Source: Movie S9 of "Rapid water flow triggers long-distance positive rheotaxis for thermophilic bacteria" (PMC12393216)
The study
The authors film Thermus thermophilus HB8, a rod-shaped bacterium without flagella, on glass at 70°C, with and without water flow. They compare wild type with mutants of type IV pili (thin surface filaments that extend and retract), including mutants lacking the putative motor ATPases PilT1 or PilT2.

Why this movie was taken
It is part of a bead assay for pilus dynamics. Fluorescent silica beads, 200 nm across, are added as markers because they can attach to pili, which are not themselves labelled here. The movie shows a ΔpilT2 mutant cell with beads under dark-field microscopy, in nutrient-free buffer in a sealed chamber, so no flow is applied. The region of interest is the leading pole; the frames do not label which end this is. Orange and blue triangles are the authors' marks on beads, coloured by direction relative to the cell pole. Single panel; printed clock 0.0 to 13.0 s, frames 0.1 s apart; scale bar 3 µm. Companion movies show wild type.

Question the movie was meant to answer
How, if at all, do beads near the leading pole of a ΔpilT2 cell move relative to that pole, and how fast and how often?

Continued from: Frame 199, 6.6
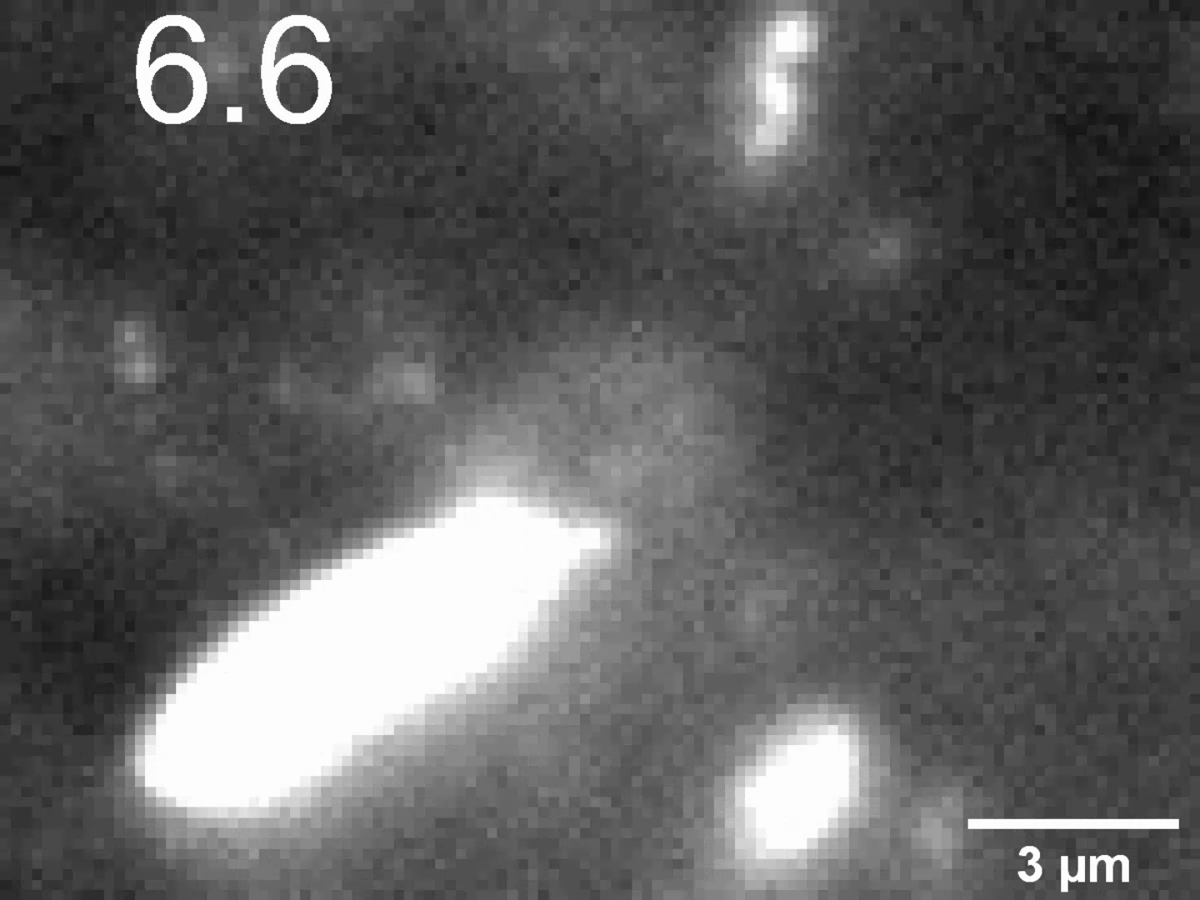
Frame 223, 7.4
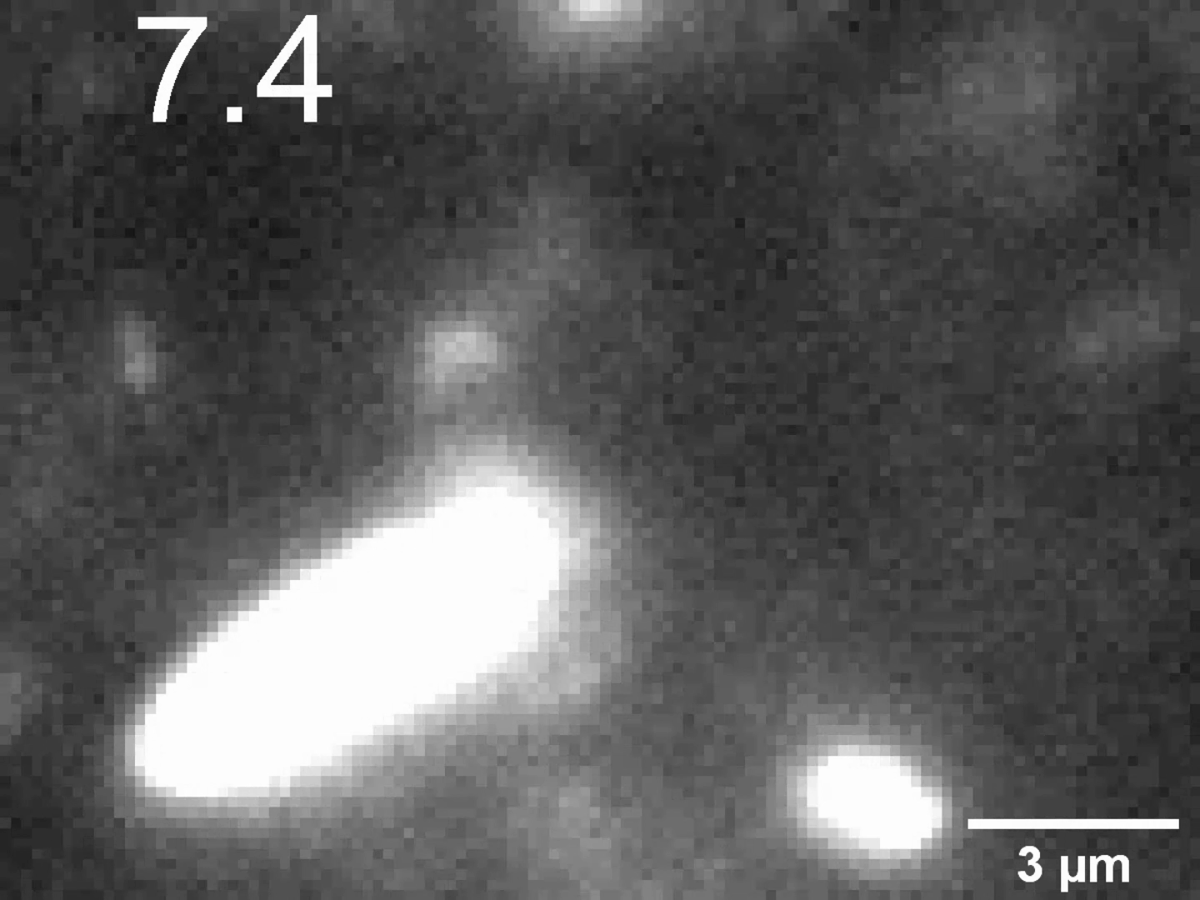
The ΔpilT2 cell's bright bead keeps hovering out of focus ahead of the pole, while the cell body begins to pivot. The bead's diffuse halo moves out to nearly 2 µm by 6.9 s and back to under 1 µm by 7.1 s. The small spot inside it moves with it, as the central spot does in other out-of-focus beads here, so it is probably part of that bead's image and not a second bead on its own pilus. The return, at more than 5 µm/s, is faster than wild-type retraction, so a loose tether or hovering explains it better than a motor. By 7.4 s only a glow remains around the shoulder.

The rear end of the cell slides sideways by another 0.25 µm while the pole under study moves much less, and a spot stuck to the glass nearby stays put. This is a pivot, not crawling; a pilus gripping the glass could have tugged the body, or a loosely adhered cell could have rocked.

A faint bead off the flank, if the same throughout, recedes to about 3.5 µm from the near shoulder, then closes to about 2 µm between 7.1 and 7.4 s. This reversal fits diffusion at least as well as pulling. The second bright bead recedes to nearly 6 µm.

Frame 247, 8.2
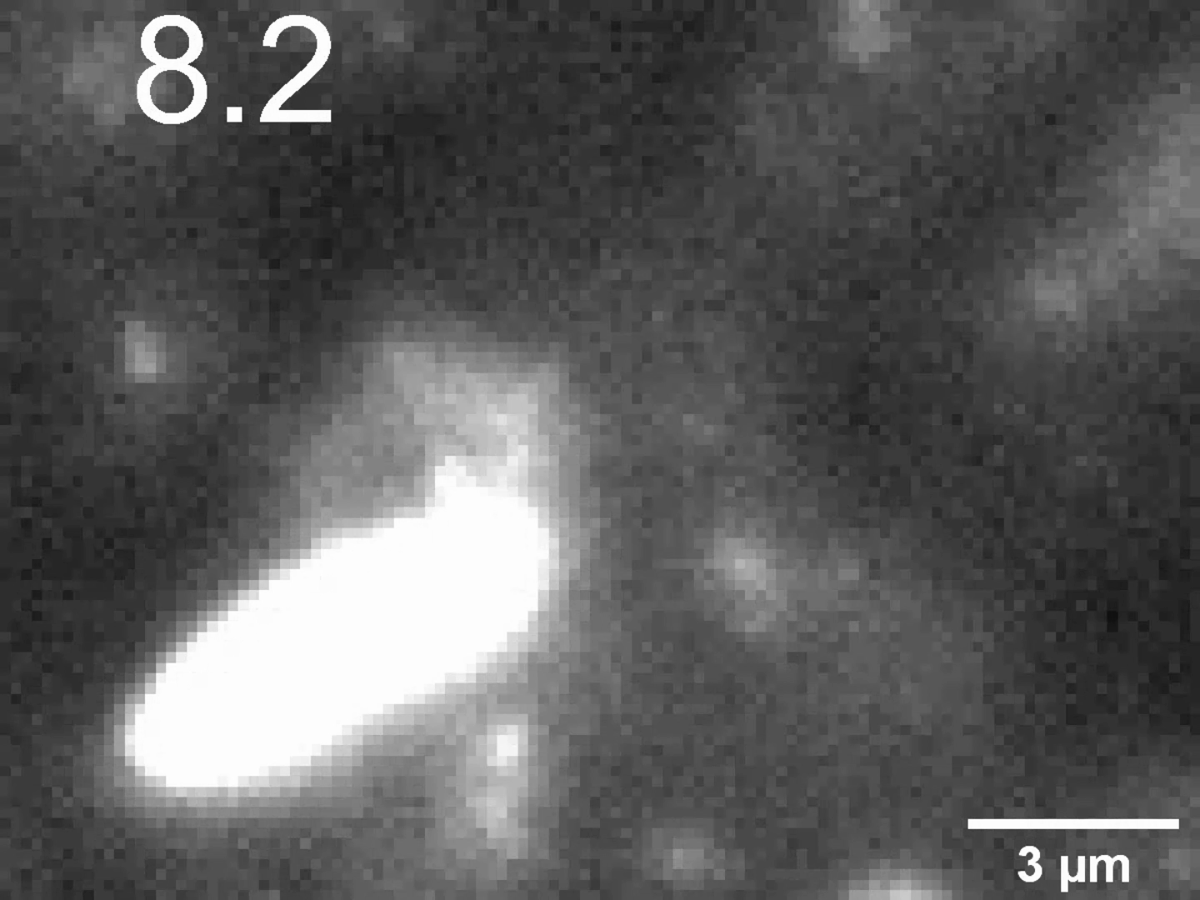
The ΔpilT2 cell still shows no clear bead capture; beads linger around its pole and swing along it. The faint bead I flagged near the shoulder, if the same throughout, closes from nearly 2 µm to about 0.5 µm from the cell's edge by 8.0 s, roughly 2 to 3 µm/s. A PilT1-driven pilus could pull this fast, but much of its path curves around the tip. At 8.2 s a spike sits on the opposite shoulder, over 2 µm away, so this bead either did not hold or that is another one. The larger bead's defocused glow shifts from one side of the pole to the other, favouring loose tethering or hovering over retraction to a fixed point.

A bead off the flank behind the pole closes from about 2.6 to 1.1 µm between 7.9 and 8.2 s, while one ahead recedes, then closes by nearly 2 µm in the last step; free diffusion explains both. The second bright bead instead moves away to the edge of view, arguing against shared inward drift. The rear end of the cell slips sideways by a further 0.15 µm by 7.8 s and then stops, completing a pivot of about half a micrometre there without any advance.

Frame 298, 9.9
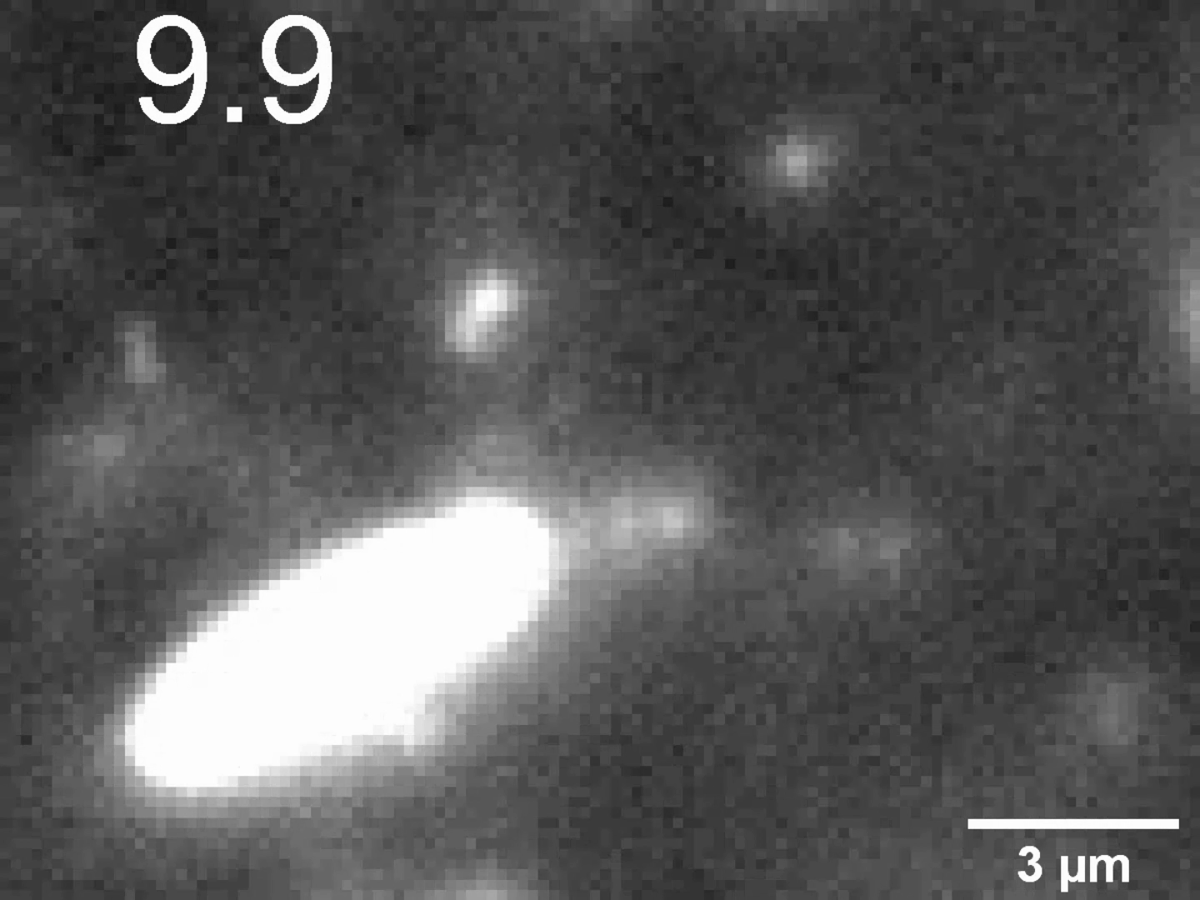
The ΔpilT2 cell may now be holding a bead on a pilus without reeling it in. A small bead stays about 2 to 2.7 µm ahead of the pole through most of 8.7 to 9.8 s. It dips to about 1.5 µm at 9.1 s, and its image is drawn into a streak pointing at the pole by 9.2 s, before it stands off again. A free bead would typically wander about 5 µm in that time, so tethering or drag near the glass is likely. The bead jumping in and out again suggests slack or a brief tug rather than full retraction. A second, nearer spot shows at the pole at 9.6 s. By 9.9 s the bead appears about 1.8 µm off toward one side, if it is the same one, and a faint streak through a nearer spot links it to the pole.

A fainter bead may have come inward from about 2.7 to 1.5 µm by 8.4 s, with a bulge on the shoulder at 8.7 s. PilT1 could have pulled it, but the bulge shifts rearward and is gone by 9.3 s, suggesting passing contact.

Another bead appears about 3 µm ahead and mostly swings sideways, closing only to about 2.6 µm. The cell does not advance.

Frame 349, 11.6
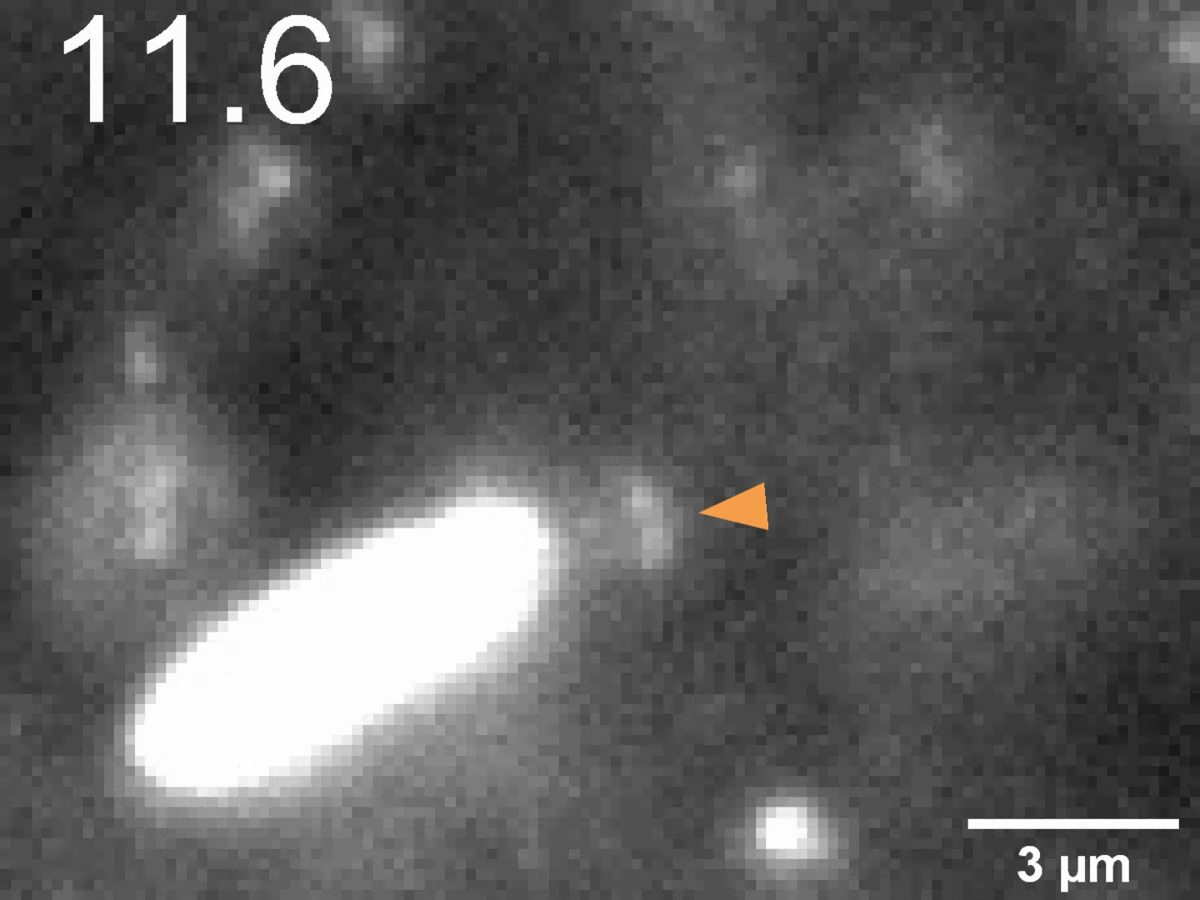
The ΔpilT2 pole now gives its clearest sign of outward transport, as expected if a pilus extends. A small bead emerges from the cell's glare about 0.4 µm from the envelope at 10.4 s, where the authors' outward mark appears. It then moves out in nearly every step to about 0.6, 1.0 and 1.4 µm by 11.3 s, roughly 1.1 µm/s. That matches the extension speed reported for wild-type Thermus pili, about 1 µm/s (PMC12024867), so the extension ATPase (PilF in Thermus) probably works normally without PilT2. The inward mark appears by 11.5 s, with the bead about 1.4 µm out. No return is visible yet.

A free bead would typically wander nearly 5 µm in that time, so tethering is likely, though a slack tether could also drift outward. No inward approach precedes it: the spot seen at 10.1 to 10.3 s continues as a fainter companion farther out. That companion moves in and out alongside, and the two images overlap from 11.3 to 11.5 s, so which is which afterwards is not certain.

A bright bead off the flank drifts away, and the cell stays still.

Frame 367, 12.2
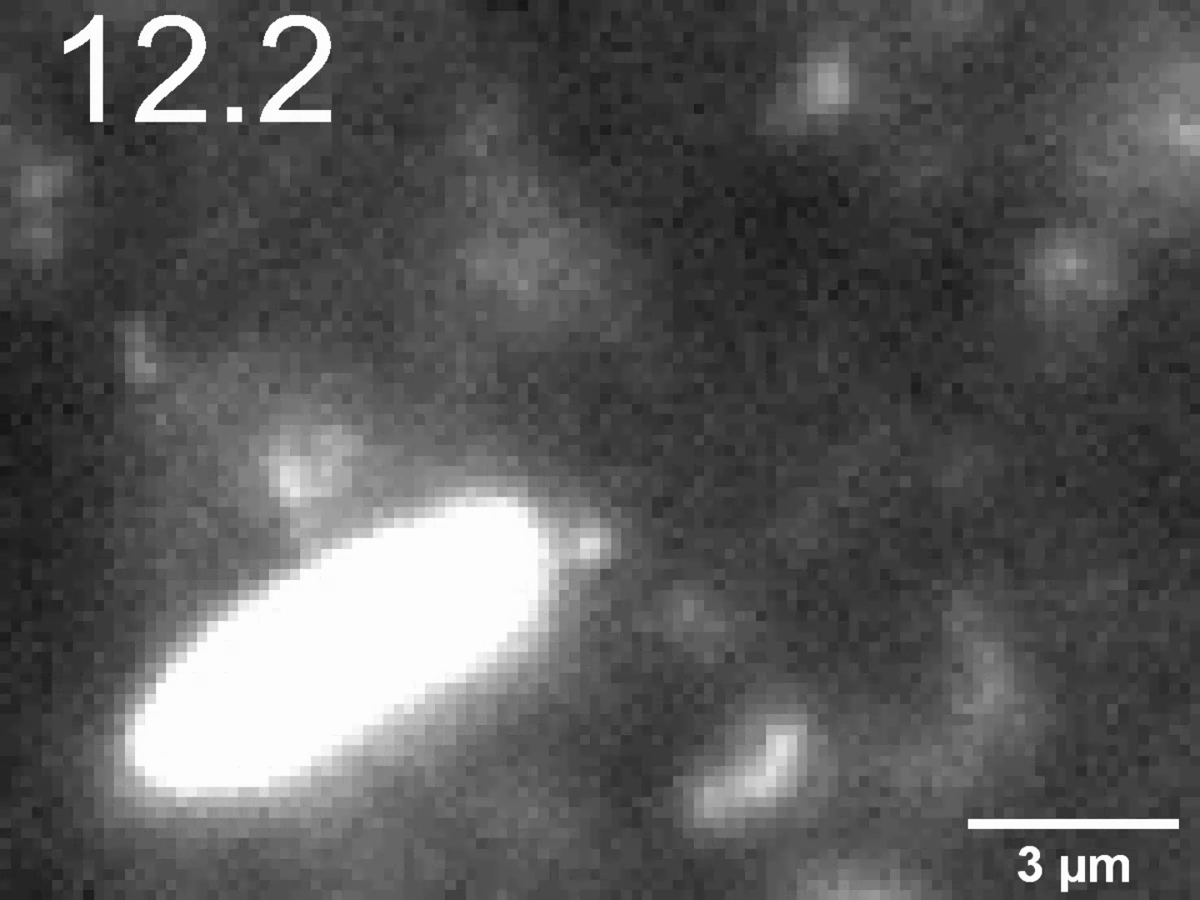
The ΔpilT2 cell now draws a small bead steadily toward its pole, as a retracting pilus would. Of the two beads that overlapped, the brighter closes from about 1.4 to 0.6 µm between 11.6 and 12.2 s, roughly 1.3 µm/s, with no visible retreat. The authors' inward mark accompanies the start, supporting that reading. Its brightness suggests it is the bead that had travelled outward, but the overlap leaves a swap with its companion possible.

Most 0.1 s steps are about 0.3 µm or less, whereas a free 200 nm bead would typically jump about 1.5 µm. The bead is therefore almost certainly restrained, and its sustained approach favours pulling, probably by PilT1, over a loose tether swinging. If it is the same bead, this is one extension–retraction cycle of a pilus. Either way PilT2 is apparently not essential for retraction. The pace is under half the 3 µm/s reported for wild-type retraction (PMC12024867), which a missing motor could explain, as could a slow individual pilus.

The fainter companion lags, then probably swings aside, weakening the idea that one pilus carries both. Beads off both flanks keep wandering, arguing against shared flow, and the cell does not advance.

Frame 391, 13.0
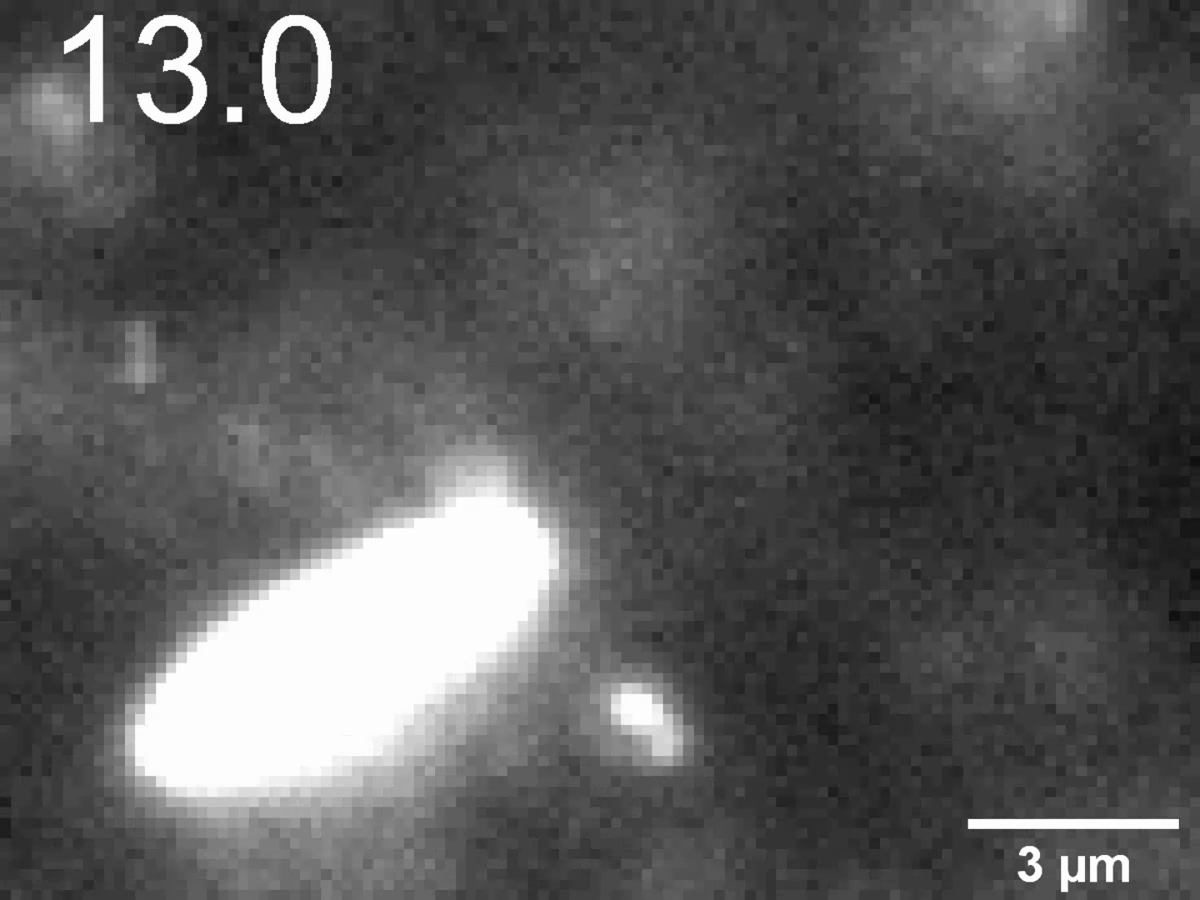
The ΔpilT2 cell brings its bead all the way to the pole, completing the inward trip I flagged at 12.2 s. The gap shrinks from about 0.5 to 0.3 µm by 12.4 s, then the bead becomes a small spike on the envelope at 12.6 to 12.7 s and merges with the cell by 12.8 s. That continues the approach at roughly 1 µm/s without visible retreat, as expected if a pilus retracts fully, probably driven by PilT1. Once merged, the bead is hidden by the cell's glare, so firm holding is unproven.

The fainter companion moves away as this bead closes, so one shared pilus is now unlikely. The bright bead off the flank instead jumps about 2 µm closer in the last step, which fits diffusion better than pulling, and a diffuse glow on the opposite shoulder is probably another passing bead.

The cell never crawls. This movie therefore supports occasional pilus cycling without PilT2, but one cell cannot establish how often.

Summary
Type IV pili grow when an extension ATPase drives pilin assembly and shorten when it is reversed, typically by PilT-type motors. Beads attached to these invisible filaments can report both phases. Over 13 s, this ΔpilT2 cell probably pulled in at least two beads and carried one out. A bright bead, marked by the authors almost 7 µm away, closed on the pole for over 3 s, wobbled briefly near 2 µm, touched at about 3.7 s and merged by 4.6 s. For its first 2.4 s its steps scattered four times more sideways than toward the pole and it never stepped clearly outward, as on a shortening, pivoting tether. Two other bright beads scattered about equally in both directions and did not approach overall.

Meanwhile a second marked bead slipped the last half-micrometre to the envelope (0.5–0.9 s). Later a small bead moved out from about 0.4 to 1.4 µm (10.4–11.3 s), and a bead, probably the same one, came back and merged by 12.8 s. The bright bead did not stay fixed: it sprang out, returned by 5.7 s, then hovered out of focus. The cell did not crawl, but its rear pivoted sideways between 6.4 and 7.8 s.

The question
Beads move both ways near the ΔpilT2 pole. Outward movement runs at about 1.1 µm/s. Inward movement averages 1.8 µm/s for the bright bead over 0–2.4 s, about 1.1 µm/s for its final merging, and 1.2–1.3 µm/s for the small bead at 11.6–12.6 s; an unmarked return at 5.1–5.7 s reaches about 3 µm/s. Small or strongly directional steps argue against free diffusion, so PilT2 is apparently not essential for retraction. PilT1 is the likely motor, though nothing here identifies it.

Wild-type pili are reported to extend at 1 µm/s and retract at 3 µm/s (PMC12024867), and three marked inward trips in the wild-type leading-pole companion movie run at about 3 to 4 µm/s. Extension here looks normal, while the marked retractions look slower, though one cell cannot establish this.

The authors mark three inward movements and one outward in 13 s, against seven and four in 10.8 s of the wild-type companion, where some marks may follow the same bead. That hints at fewer events, but bead supply differs and beads miss pili that catch nothing.

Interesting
1. Marked inward trips run at roughly half the wild-type speed or less, while outward speed matches. PilT2 may speed retraction, or drag on a bead clump and a few slow pili may account for it. Confidence is low to moderate. Many tracks of single beads in wild type, ΔpilT1, ΔpilT2, the double mutant and a pilin-null control would test this, and whether retraction needs either motor.

2. The bright bead started more than twice the average pilus length (about 3 µm, PMC12024867) from the pole. Either a very long pilus held it, or another attraction or chance brought it within reach. Confidence in pulling is moderate, because directed, uneven scatter is hard to get by diffusion but one bead was picked from several. Labelled pilin imaged with beads, and the pilin-null control, would separate these.

3. Between 6.4 and 7.8 s, the rear of the cell swings sideways by about 0.5 µm while the studied pole moves about 0.1 to 0.2 µm and a spot stuck to the glass stays put. A pilus gripping the glass could have tugged it, or a loosely adhered body could have rocked. I am confident of the shift, but not its cause. Tracking both poles with labelled pili, and in pilin-null cells, would test it.

